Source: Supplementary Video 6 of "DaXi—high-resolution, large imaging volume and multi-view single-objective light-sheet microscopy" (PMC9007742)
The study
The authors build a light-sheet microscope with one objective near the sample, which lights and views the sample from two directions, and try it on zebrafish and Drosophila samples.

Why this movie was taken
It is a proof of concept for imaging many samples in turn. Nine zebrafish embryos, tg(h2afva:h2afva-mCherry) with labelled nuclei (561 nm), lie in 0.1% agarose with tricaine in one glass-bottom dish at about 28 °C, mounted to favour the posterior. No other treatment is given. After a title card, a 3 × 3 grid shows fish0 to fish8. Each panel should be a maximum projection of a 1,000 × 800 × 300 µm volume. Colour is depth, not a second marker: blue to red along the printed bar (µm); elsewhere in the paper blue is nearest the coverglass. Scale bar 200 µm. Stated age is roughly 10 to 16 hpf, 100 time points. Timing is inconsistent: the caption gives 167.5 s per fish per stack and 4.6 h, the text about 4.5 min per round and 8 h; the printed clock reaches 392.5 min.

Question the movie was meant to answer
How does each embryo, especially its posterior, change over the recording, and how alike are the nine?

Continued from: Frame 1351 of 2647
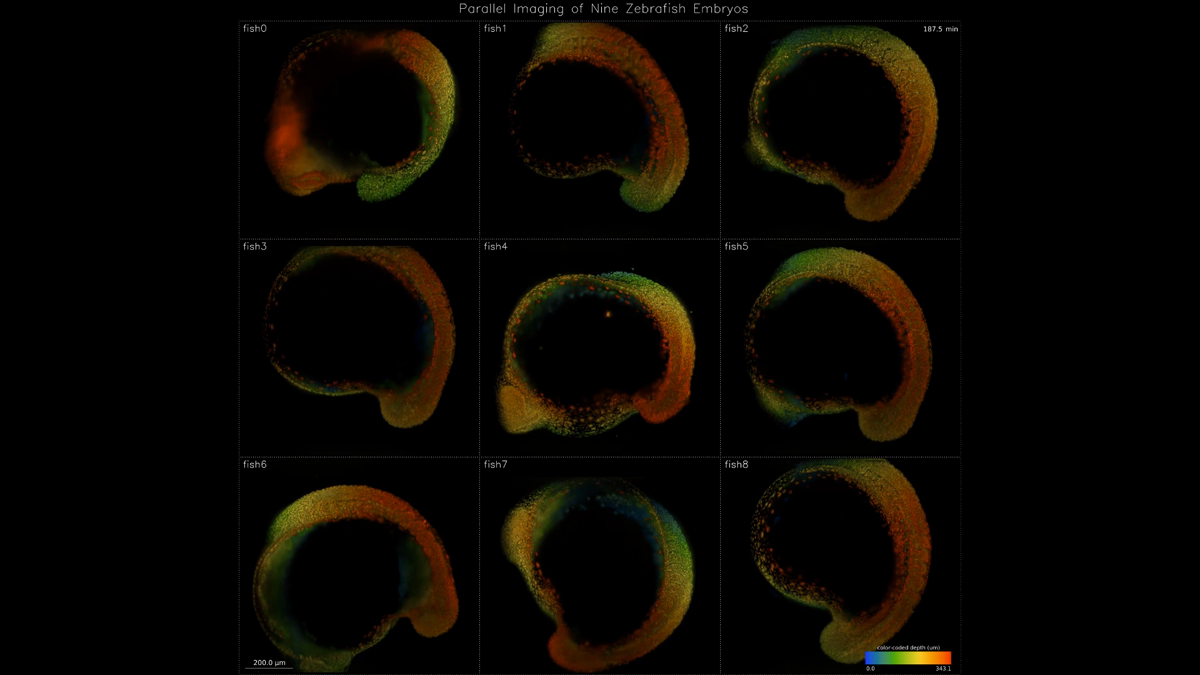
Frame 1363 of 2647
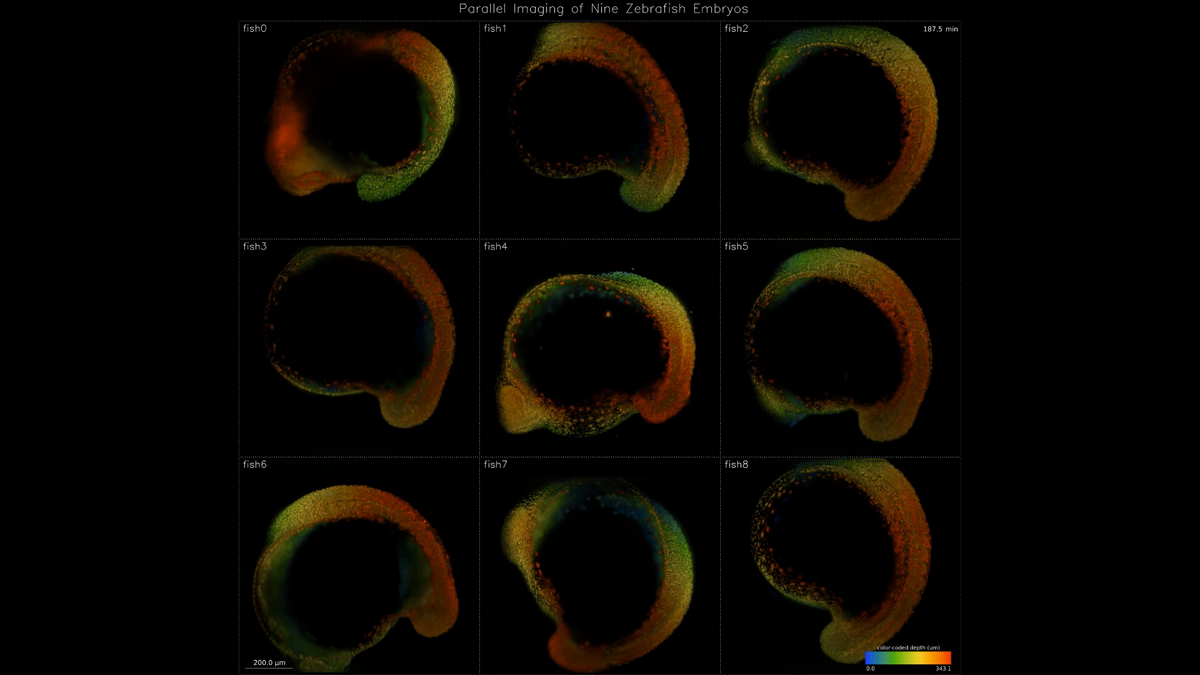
The embryos have not advanced: the clock still reads 187.5 min and all nine keep their outlines, so this is one time point shown again and says nothing about the pace of elongation.

The held view does add anatomy. In fish0, a flattened, closed contour of H2afva-mCherry nuclei lies in the head, close to the tailbud tip. It is probably an optic vesicle, whose epithelium at this age is folded around a narrow slit, and it confirms that fish0's tail is curling toward its own head. Fish3's mid-trunk now shows faint block-like outlines beside its lengthwise strands, perhaps somites, though too weak to count.

Over the ventral yolk of fish4, large, well-spaced nuclei border the yolk, while smaller, denser ones lie farther out. That layering fits yolk syncytial nuclei beneath covering cells, making both populations likely, but size and position alone cannot prove it.

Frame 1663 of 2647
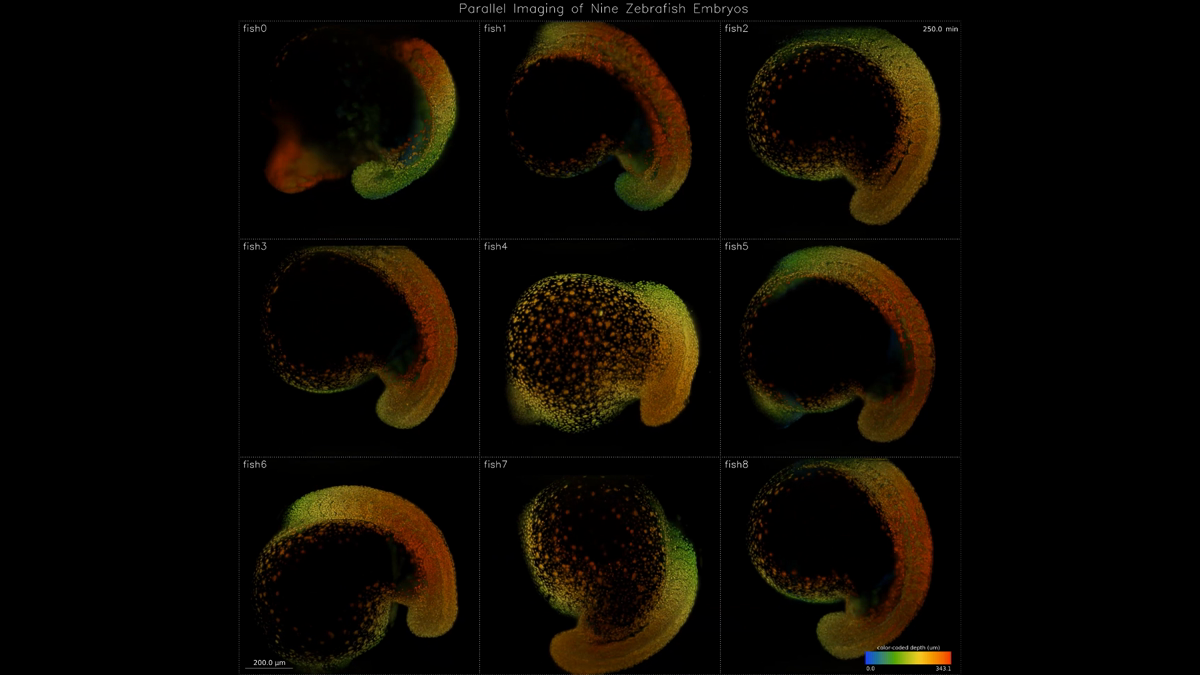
The embryos keep freeing their tails from the yolk, and the yolk is becoming bean-shaped as the notch beneath the tail base deepens. In fish0, fish1 and fish6 the tail now hooks toward the ventral side, so curling continues alongside modest lengthening. Segmentation keeps pace: about two more borders appear at the rear of fish2's somite row, as expected for an hour, and serial blocks show in fish6's anterior trunk. This shape resembles roughly mid-segmentation embryos, strengthening the case for a start later than 10 hpf.

The abrupt change at 190 min is not development. In a single 2.5 min step fish2, fish3, fish4, fish6 and fish7 all shift in depth and most gain nuclei across the yolk, fish0 shifts the opposite way and loses much of its anterior axis, and fish1, fish5 and fish8 stay put. Six embryos changing together points to the imaged volumes being re-aimed rather than to the embryos moving. It confirms that the yolk had looked empty because its surface lay outside the volume. In fish4 large, widely spaced nuclei, probably yolk syncytial, lie among smaller, denser ones, probably of covering cells. Afterwards their pattern barely changes, while tail shaping proceeds slowly and steadily.

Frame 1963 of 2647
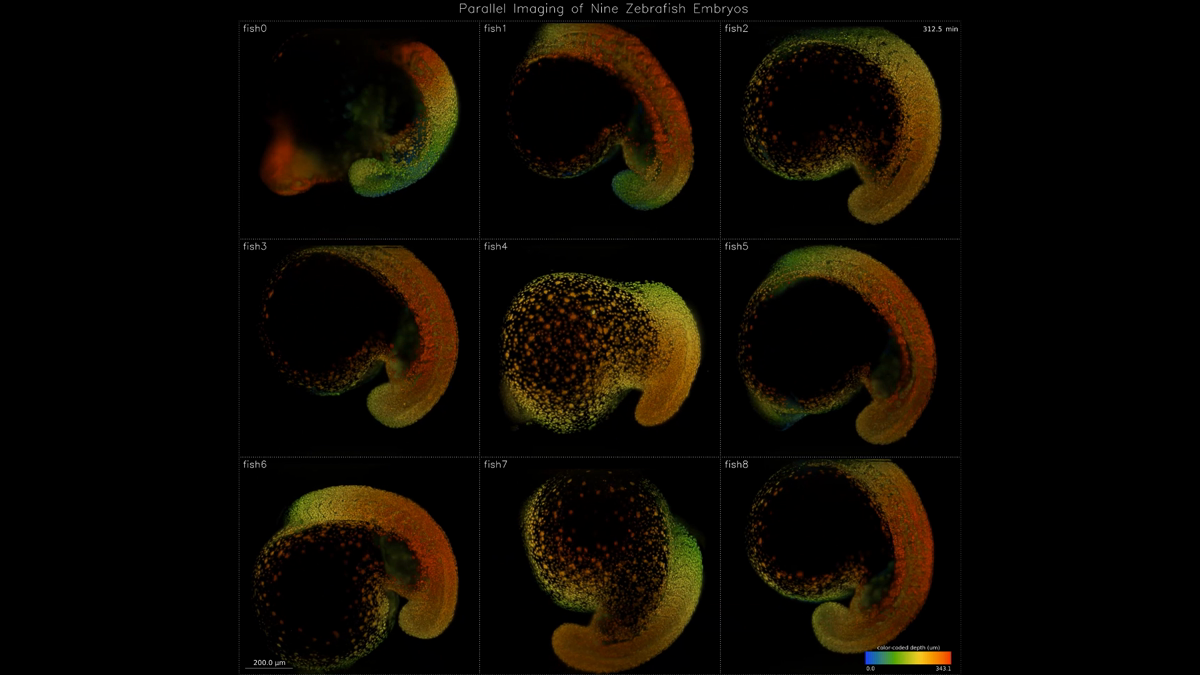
In flat view the embryos now put most of their posterior change into bending the tail rather than lengthening it. Over these 62.5 min the tailbuds of fish3, fish6 and fish8 swing ventrally and round off into hooks, while the outer curve of the trunk hardly moves. In fish4 the cleft between tail and yolk widens at a similarly gradual pace. Probably dorsal tissue and notochord still lengthen more than the ventral side, but nuclei cannot show which tissue drives the bend.

The yolk cell is being remodelled too: it pinches in toward the tail base in fish3, fish6 and fish7, perhaps an early step toward the yolk extension. The dim haze growing there in fish3, fish5 and fish6 is too diffuse to be resolved cells, and may be yolk or scattered light.

Fish1 changes least in outline, but its tail tip moves about 20 µm along the depth axis while its trunk does not, so it too is bending, partly out of the plane shown. Fish7's brief depth shift at 297.5 min lasts one time point and reverses, so it is not a tissue movement. The clock has now passed the caption's 4.6 h, so that duration cannot be used to calibrate tempo.

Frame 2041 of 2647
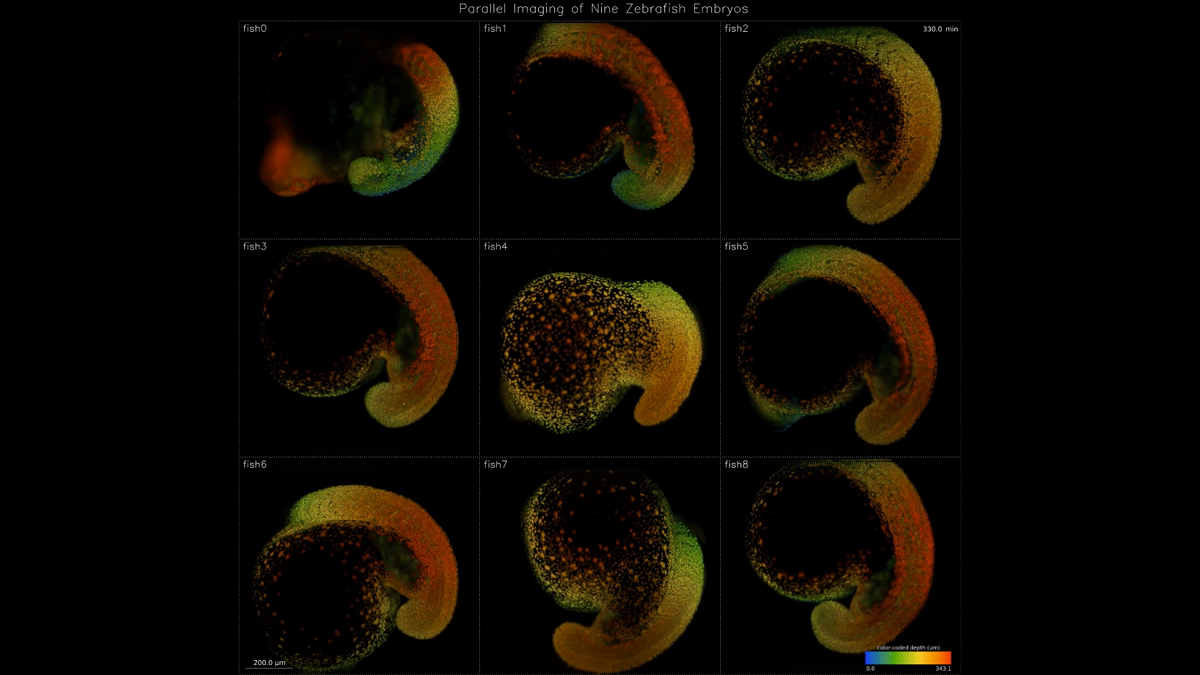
The embryos keep curling their tails ventrally, slowly and without a new phase. In fish3 the tailbud tip moves roughly 10 µm toward the yolk over these 17.5 min. In fish2, fish5 and fish8 the movement is at most a few micrometres, close to what can be resolved, while the trunk's outer curve stays nearly fixed. That continues the bending seen before, probably driven by unequal dorsal and ventral growth. At the known pace only about half a somite pair would be added, so the lack of an obvious new boundary says nothing against a running clock.

Over the yolk, the nuclei of fish4 and fish7 keep their number and pattern: individual large, well-spaced nuclei can be recognised at both times with hardly any displacement. The yolk surface is therefore a stable sheet on this time scale, with no sign of nuclear loss or clearance. The darker centre of fish7's yolk was already there at the start of the interval, probably because the cap of the yolk lies just outside the imaged volume. So the slow change is concentrated in the tail and the cleft beneath it, not spread over the whole embryo.

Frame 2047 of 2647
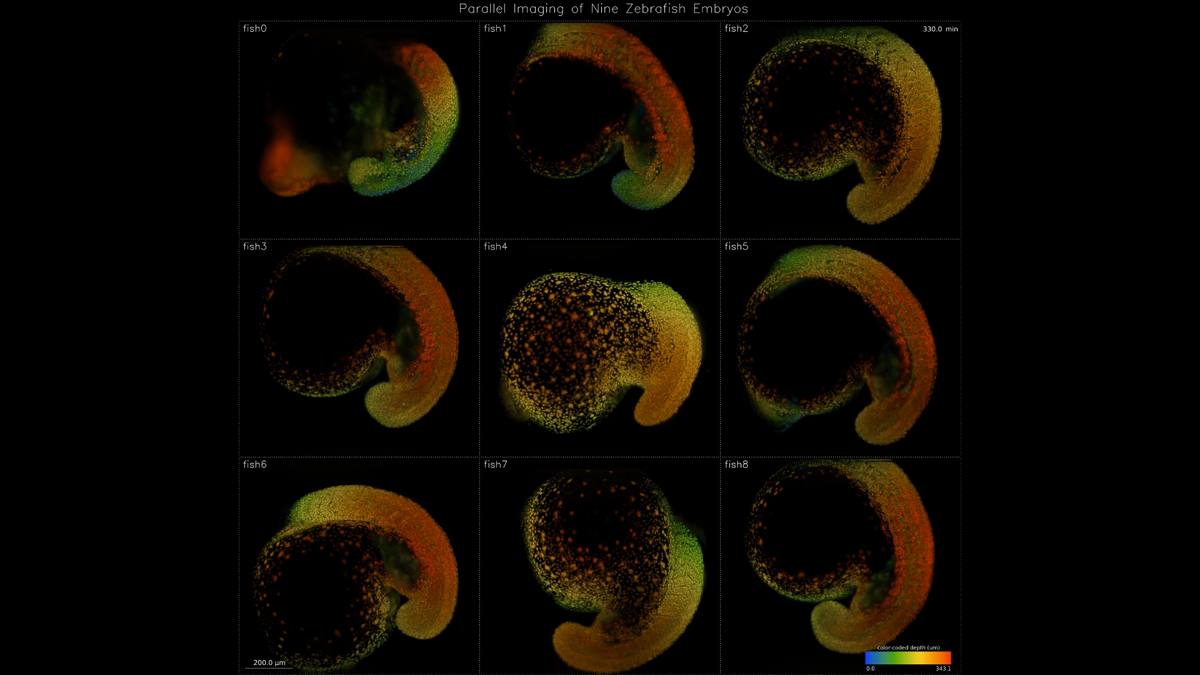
The embryos have not advanced: the clock still reads 330.0 min and all nine keep their outlines, so this is the same time point shown again, not a pause in tail curling.

The held view helps with the yolk. In fish3, the dim, nucleus-poor wedge lies between the trunk and the ventral cover of scattered nuclei, just in front of the tail base. Fish1, fish5, fish6 and fish8 have a similar wedge in the same place. That is where the yolk extension forms in zebrafish, so the wedge is probably yolk being narrowed beneath the trunk, although scattered light could add to the haze. Its recurrence makes a shared step in yolk remodelling more likely than a defect in one fish. Fish3's lengthwise strands also bend with the tail before giving way to an evenly packed bud, so tissue order is kept through the curve.

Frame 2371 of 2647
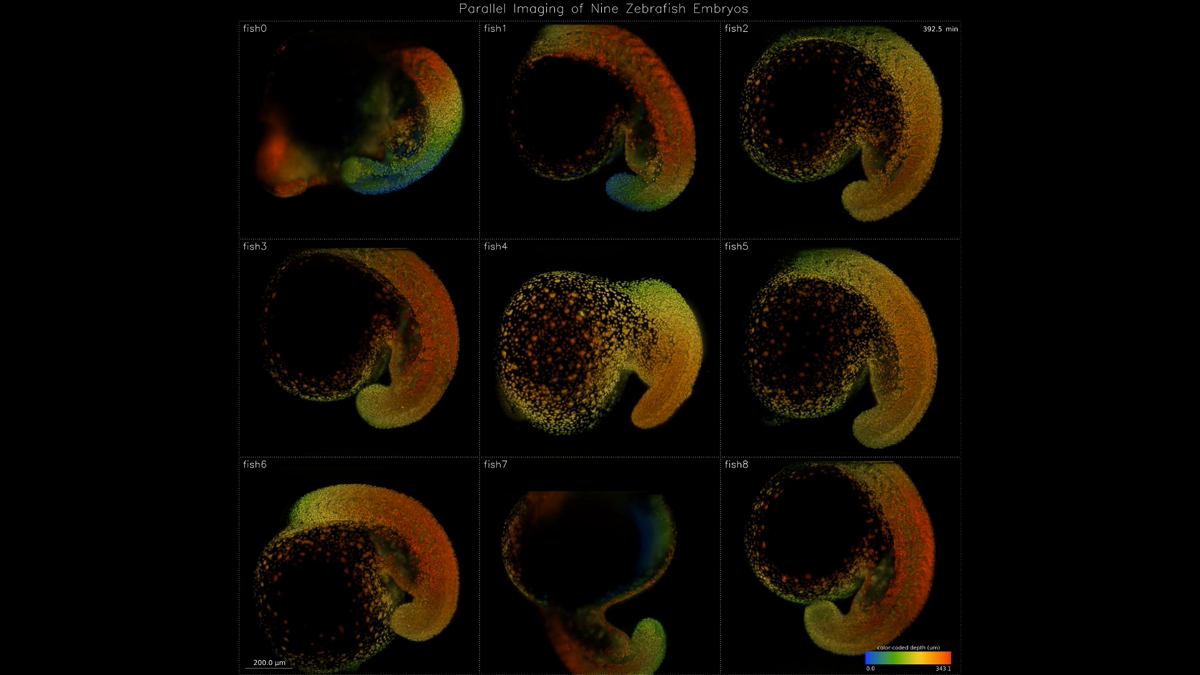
Most embryos keep curling and narrowing their tails over these 62.5 min, at the same slow pace. The bud tips of fish3 and fish8 move roughly 20 µm along the yolk toward the head, and fish4's tail becomes slimmer as its cleft opens. The tail tips of fish0 and fish1 also move some 40–50 µm toward the low end of the depth scale while their trunks stay put, so these tails bend partly out of plane and flat views underestimate lengthening. Repeated bands in the anterior trunks of fish1 and fish2 remain visible as somites, and fish2 shows further borders near its tail base.

At 332.5 min fish7 and fish5 change abruptly in one 2.5 min step, and every other panel shifts slightly at the same moment, so the acquisition was probably interrupted or re-aimed there. Fish7's trunk and tail hook reverse sides, so that embryo probably also rolled in the soft agarose; its cut top edge now lies lower across the yolk. Its yolk narrows steeply toward the tail base, consistent with an emerging yolk extension, though this new view cannot date the narrowing. Fish5 gains yolk-surface nuclei with little change in outline, so its imaged depth shifted rather than cells spreading, and its tail then goes on curling like the others.

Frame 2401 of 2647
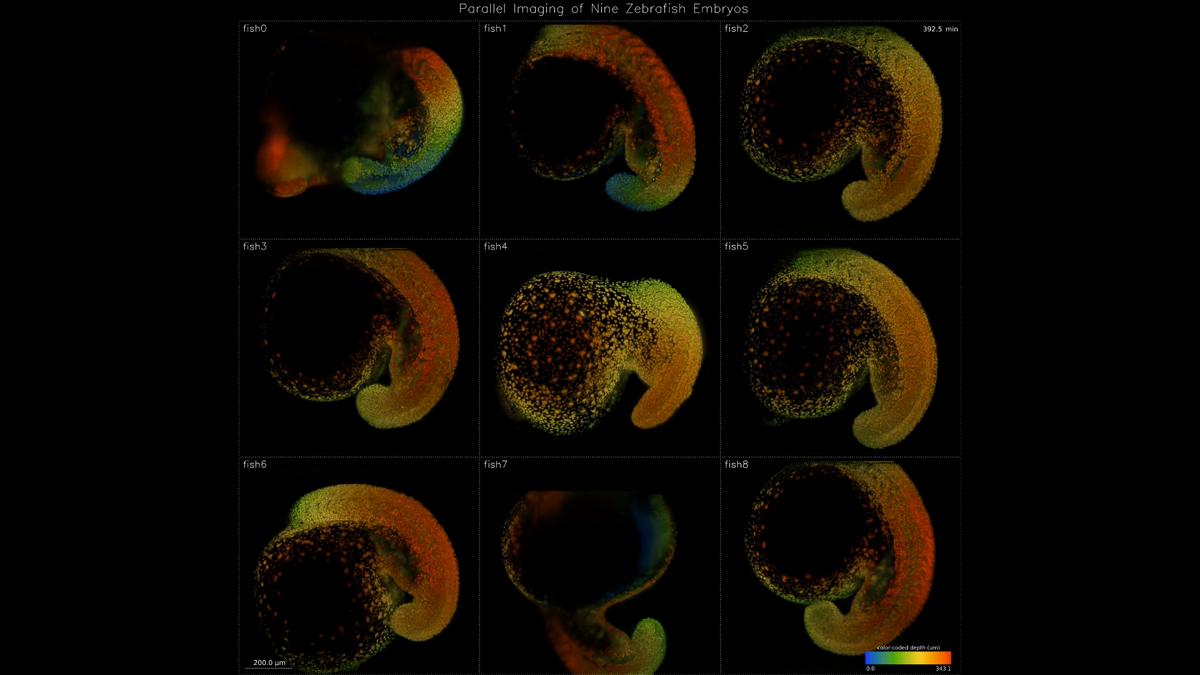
The embryos have not advanced: the clock still reads 392.5 min and all nine keep their outlines, so this is a held time point, not a halt in tail growth.

The held view does allow a comparison. The tail is set off from the yolk by a cleft in almost every fish, and most have a hooked, evenly packed bud, so the posterior programme looks shared. Fish3 and fish8 are more curled than fish2 and fish4, but tilt could produce much of that difference, and fish0 and fish7 cannot be ranked fairly.

In fish2, narrow nucleus-poor borders now cross the trunk almost to the tail base, roughly 40–50 µm apart, while the bud stays unsegmented. Followed back through the recording, at least eight of them have appeared behind the somites present at 5 min. About 13 new pairs would be expected over 6.5 h at 28 °C; since the newest borders are the faintest, eight is a minimum and does not by itself show a slow clock. The other fish show too few borders for the same comparison.

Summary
The zebrafish embryo builds its posterior by coupling axis extension to segmentation. In known work, a molecular clock times somites, the presomitic mesoderm lengthens largely by compaction and rearrangement (PMC7612712), and the notochord also lengthens the axis. H2afva-mCherry shows nuclear arrangement, not these signals or forces.

At 5 min, each embryo's dense axis curved around its yolk, with a thinly covered ventral side, and fish1 and fish2 already had a few somites in the anterior trunk. By 65–130 min the tailbuds had become rounded knobs and the yolk notched beneath them. The tips advanced only tens of micrometres, but the somites of fish1 and fish2 slid headward, by roughly 50–80 µm over most of the recording, so the axis lengthened more than the tips suggest. From about 190 to 312 min the tails separated from the yolk and hooked ventrally, and a nucleus-poor wedge, probably narrowing yolk, appeared in front of the tail base in several fish. By 392.5 min most tails were slimmer and more curled, and fish2's somite borders reached almost to its tail base. Three single-step jumps are not development: fish4 at 135 min, six fish together at 190 min, and fish5 and fish7 at 332.5 min, when the other panels also shifted slightly. The last two were probably re-aimed acquisitions, with fish7 also rolling.

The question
Partly answered. The posterior changes clearly: comparing frame 475 (5 min), 1099 (135 min), 1963 (312.5 min) and 2401 (392.5 min), a blunt tailbud becomes a rounded, ventrally hooked tail set off by a cleft. Almost all fish follow this sequence at broadly similar times, so the programme looks shared.

How closely alike they are remains unsettled. Fish3 and fish8 appear more curled than fish2 and fish4, but tilt could explain that; fish0 and fish7 cannot be ranked fairly. Fish2 adds about two somite borders in the first hour and at least eight in all, against about 13 expected, a minimum because the newest are faint. Too few borders show in the other fish to compare tempo between embryos. The starting stage looks later than 10 hpf, since somites are present at once. The stated timings disagree: the movie shows 158 time points at 2.5 min, not 100.

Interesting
First, two nuclear populations cover the yolk, clearest in fish4 from 190 min: large, widely spaced nuclei among smaller, denser ones. They are probably yolk syncytial and covering-layer nuclei. I am fairly confident there are two, less so of their identities. A yolk syncytial nuclear label with an enveloping-layer keratin reporter would test this.

Second, the yolk indents while the bud tip barely advances (65–190 min) and the somites slide toward the head. Tail separation may therefore need yolk remodelling as well as axial extension. The shape change is clear; the cause is a guess. Membrane imaging, local laser cuts and disruption of yolk-cortex actomyosin, compared with notochord ablation, could separate the contributions.

Third, the tail tips of fish0 and fish1 move steadily along the depth axis, faster late on, by roughly 130 µm in fish1, while their trunks stay put; the tails of fish2, fish3 and fish8 show no such steady shift. The simplest reading is ordinary ventral curling in embryos mounted with a tilted midline plane, though real sideways bending or contact with the agarose remains possible. Tracking the midline in 3D relative to the trunk, with embryos mounted on both flanks, would distinguish these.

